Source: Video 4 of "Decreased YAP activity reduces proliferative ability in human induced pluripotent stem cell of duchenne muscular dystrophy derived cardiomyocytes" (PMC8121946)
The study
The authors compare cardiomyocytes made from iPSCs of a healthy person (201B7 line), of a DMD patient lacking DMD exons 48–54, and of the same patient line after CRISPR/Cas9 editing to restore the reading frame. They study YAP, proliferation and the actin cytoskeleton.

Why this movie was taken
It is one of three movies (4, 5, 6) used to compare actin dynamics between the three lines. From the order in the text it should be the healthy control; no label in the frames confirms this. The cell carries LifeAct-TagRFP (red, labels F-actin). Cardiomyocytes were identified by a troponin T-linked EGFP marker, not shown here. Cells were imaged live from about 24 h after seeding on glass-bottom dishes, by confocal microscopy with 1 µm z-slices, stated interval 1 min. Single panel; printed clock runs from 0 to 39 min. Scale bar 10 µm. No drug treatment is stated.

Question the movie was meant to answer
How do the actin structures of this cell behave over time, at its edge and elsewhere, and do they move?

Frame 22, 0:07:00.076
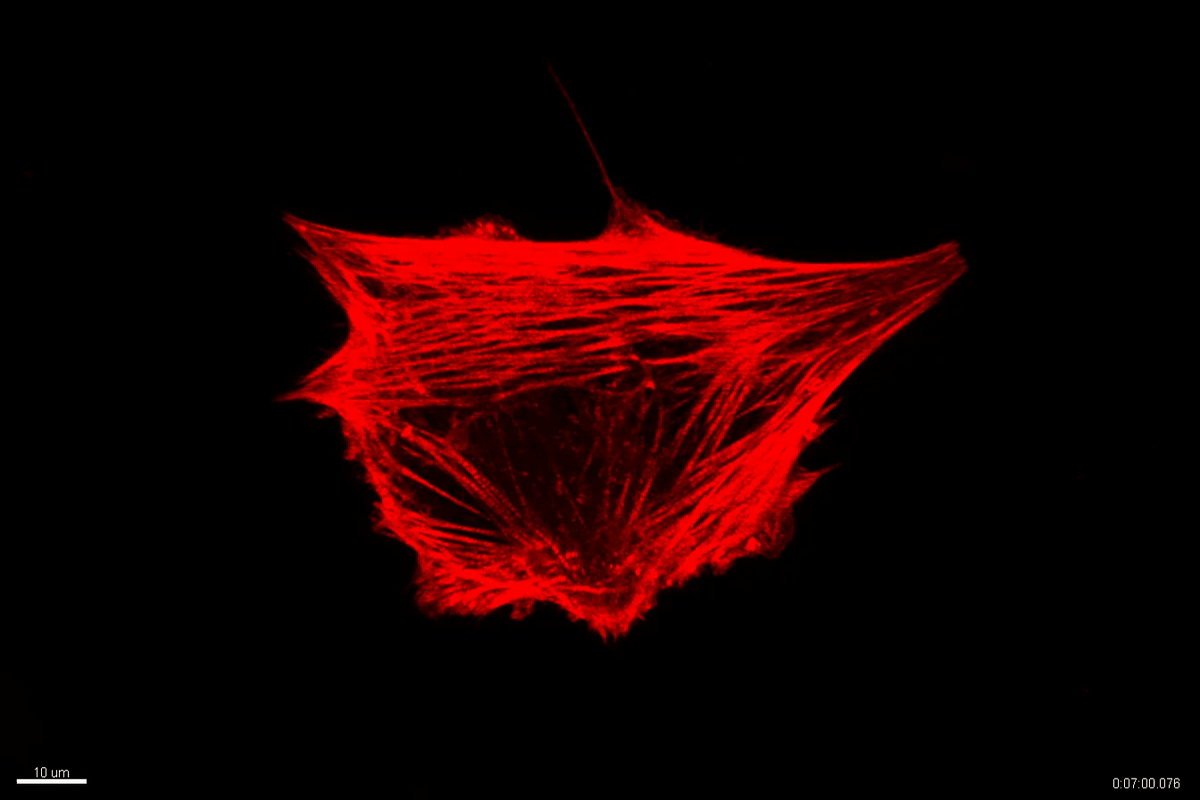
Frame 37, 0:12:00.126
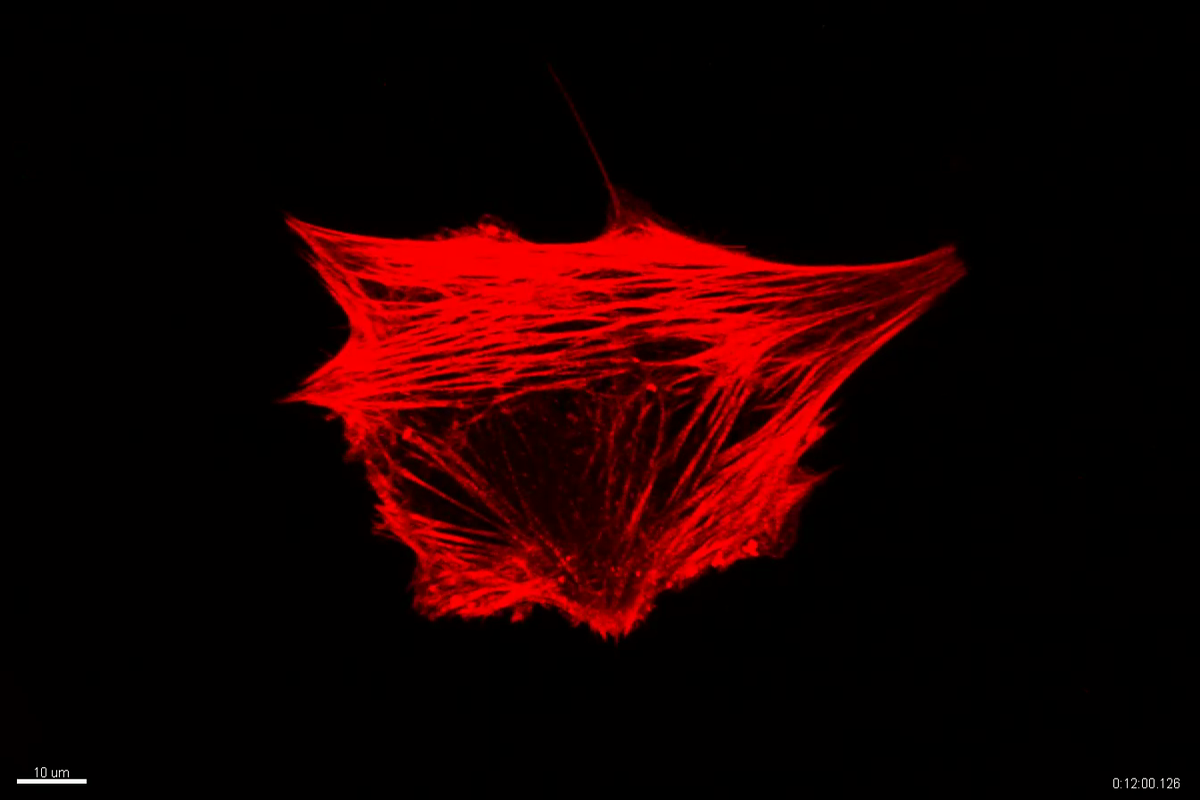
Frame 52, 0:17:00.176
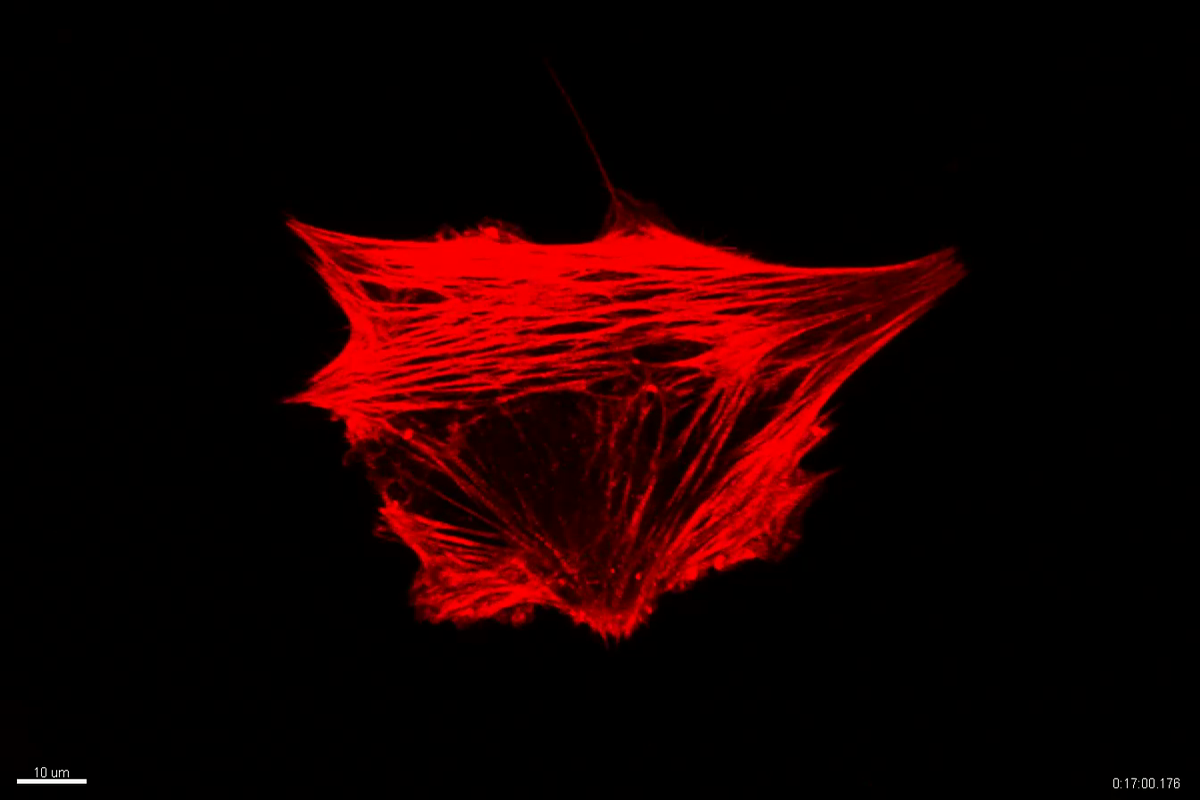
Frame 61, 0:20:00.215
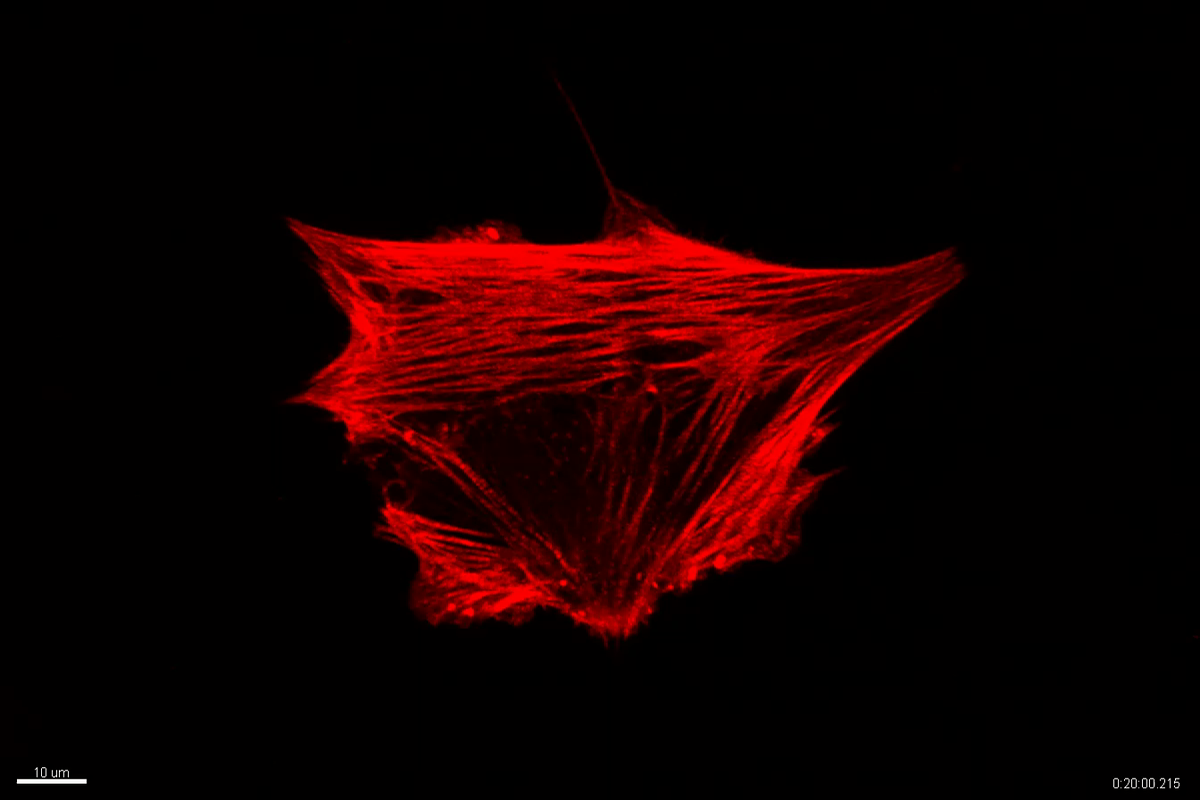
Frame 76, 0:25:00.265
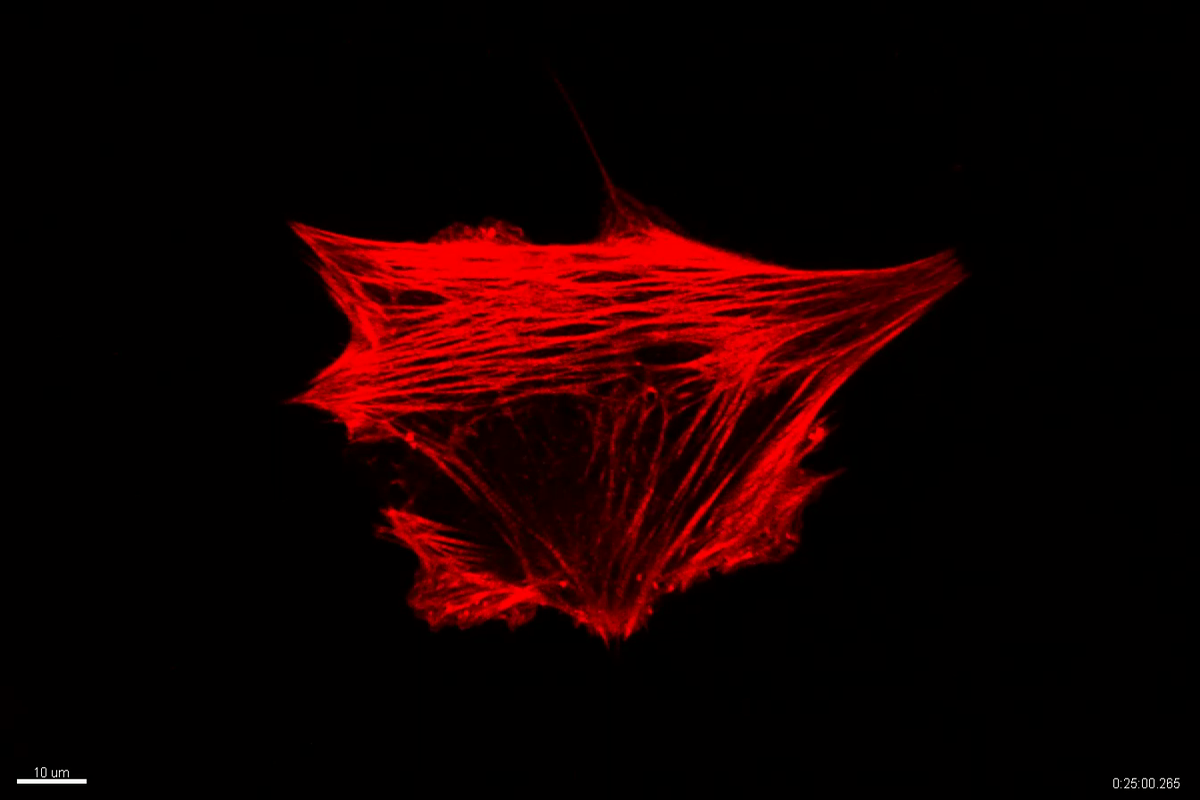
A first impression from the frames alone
Persistent double row of beads at sub-sarcomeric spacing, outlasting the neighbouring rim. Frames repeatedly show two neighbouring bead rows on the same path, with spacing measured in the notes at about 0.9 µm, before and after the rim beside it is lost. Fan fibres also look beaded around 27-30 min. Established: the spacing lies between muscle stress fibres and mature sarcomeres in human iPSC-cardiomyocytes. Inference: the bundle could be a premyofibril-like intermediate aligning laterally, or an ordinary stress fibre with periodic crosslinkers. Its survival could mean it has become the new free-edge load bearer.

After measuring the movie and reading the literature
Beaded actin bundle probably has ordinary sarcomere spacing
In one bundle of one control heart-muscle cell the actin beads are real, but the stronger repeat is about 1.75 µm, like a normal muscle sarcomere, and the 0.9 µm beads first reported are about half of that repeat.

The tests that would settle this, alpha-actinin, myosin or troponin on the bundle itself, cannot be run on an actin-only movie. What follows concerns one bundle in one cell, and the same periodicity is not enriched across the cell or in the four other movies measured.

A day after plating, human iPSC cardiomyocytes hold stress fibres near the edge and striated myofibrils further in. The question was whether one oblique bundle in a healthy control cell, beaded at about 0.9 µm, was something in between.

The beads are there. From 7 to 39 min the bundle shows neighbouring beaded rows continuing into a single strand, while the rim beside it is lost. A peak at 6.24 px, 0.89 µm, reproduces the first reader's number. It is not the strongest repeat. Dark gaps divide the distal strand every 12-12.8 px, and the autocorrelation peaks near 12 and again near 24 px. Fits restricted to 10-15 px give 1.70-1.77 µm in all three stretches, with the fine component at 1.86-1.99 times that frequency.

Could the video make this? The file carries rescaling or compression grids. Smooth simulated lines through an assumed pipeline acquire fine beading of up to 7%, against 8-11% observed, but only 1-5% at the longer period, against 10-21%. The distal pattern also travels about 1.1 µm, with fine and coarse components phase-coupled at 0.89, and 0.85 in the proximal upper row. A grid would stay still. The lower row is less clear: coupling is 0.60 and its phase is erratic. Fine-band profiles also lose correlation within 10 min when drift is not corrected. The long repeat therefore most likely belongs to the cell; the fine beads are probably part structure and part video.

About 1.7 µm is the published Z-line spacing in these cells, against about 0.5 µm in their muscle stress fibres, and the source paper shows striated troponin T bundles in another cell. The ordinary reading, about 70% likely, is a thin myofibril. That it is a sarcomere repeat is inferred, not seen.

The intermediate-structure idea is not supported. Whether the bundle took over load cannot be told: it survived, but nothing measured force. Row alignment (0.82) could be bleed-through. One fan spot, chosen afterwards, repeats at 1.71 µm. Frames before 7 min are too bright to judge.

The source paper analysed flow at a different edge of this cell; Fig. 4C was not opened. The next step is this cell's troponin T-EGFP channel.

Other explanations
1) Premyofibril-like intermediate with true 0.9 µm spacing (first reader): about 10%. For: the 6.2 px peak is in the file, and some gaps at 27-39 min are 4-8 px. Against: the stronger repeat is about double, and the fine component is phase-coupled to it in 2 of 3 stretches. Decisive test (staining) not possible here.

2) Sampling or compression artefact: about 8% for the whole pattern, perhaps 40% for a sizeable part of the fine beads. For: grid peaks; simulated fine beading up to 7%; bump frequency that varies with fibre angle, partly also in Movie 6, which is the first reader's own refutation criterion for the fine beads; fine-band correlation gone by 10 min. Against: simulation gives only 1-5% at 10-14 px; the distal pattern drifts with coupling kept; no sharp lattice peak in ridge brightness, although (0,0.44) is raised 2.6-fold with coherence 0.60; comparable fibres in Movie 6 look smooth.

3) Ordinary stress fibre with widely spaced crosslinker or myosin bands: about 12%. For: only F-actin is labelled, and the cell as a whole is not enriched. Against: 1.75 µm fits the sarcomere value better than the about 0.5 µm of muscle stress fibres.

4) Bundle became the load-bearing free edge: cannot tell. Survival is seen; force, cutting and recoil were not measured.

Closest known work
Nearest opened: PMC6307863 (keyword passages), muscle stress fibres give rise to sarcomeres in human iPSC cardiomyocytes. Same: Lifeact imaging of human iPSC cardiomyocytes; stress fibres and sarcomeric myofibrils coexist at 24 h; spacing about 1.7 µm in sarcomeres, about 0.5 µm in stress fibres. Differs: it follows assembly from the edge. Left as new: only that one sarcomere-spaced bundle stays while the rim beside it is lost, n = 1, not found in the passages read.

PMC8576398 (opened by keyword passages): Lifeact-GFP labels cardiac thin filaments; overexpression disrupts them. Same: Lifeact in cardiomyocytes. Differs: zebrafish heart.

PMC3369942 (not opened, abstract): model of sarcomeric pattern formation by actin clusters. PMC9663467 (not opened, abstract): costamere maturation and myofibril growth in human iPSC cardiomyocytes.

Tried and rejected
True 0.9 µm period: not favoured as the fundamental, since the stronger repeat is about twice as long. Grid artefact: tempting (0.22 cycles/px times cos 44° gives 6.3 px), but not favoured for the long repeat after simulation and phase coupling. The simulation pipeline is assumed, so it bounds the artefact only roughly. Lattice scan of ridge brightness gave no ratio above 5, but (0,0.44) was 2.6 in Movie 4 and 2.1 in Movie 6. Early spectra were high-pass filtered, which itself favours periods near 12 px, so the 12.5 px maxima of a check were not used as evidence. Cell-wide map: hits near 3.5 µm sit near the window limit and were ignored. Whole-cell enrichment failed against surrogates. Luma recomputed from RGB was not independent of red and was dropped. Each time point fills about three file frames, so one was used per time; frames 121-122 jump in brightness and were excluded.

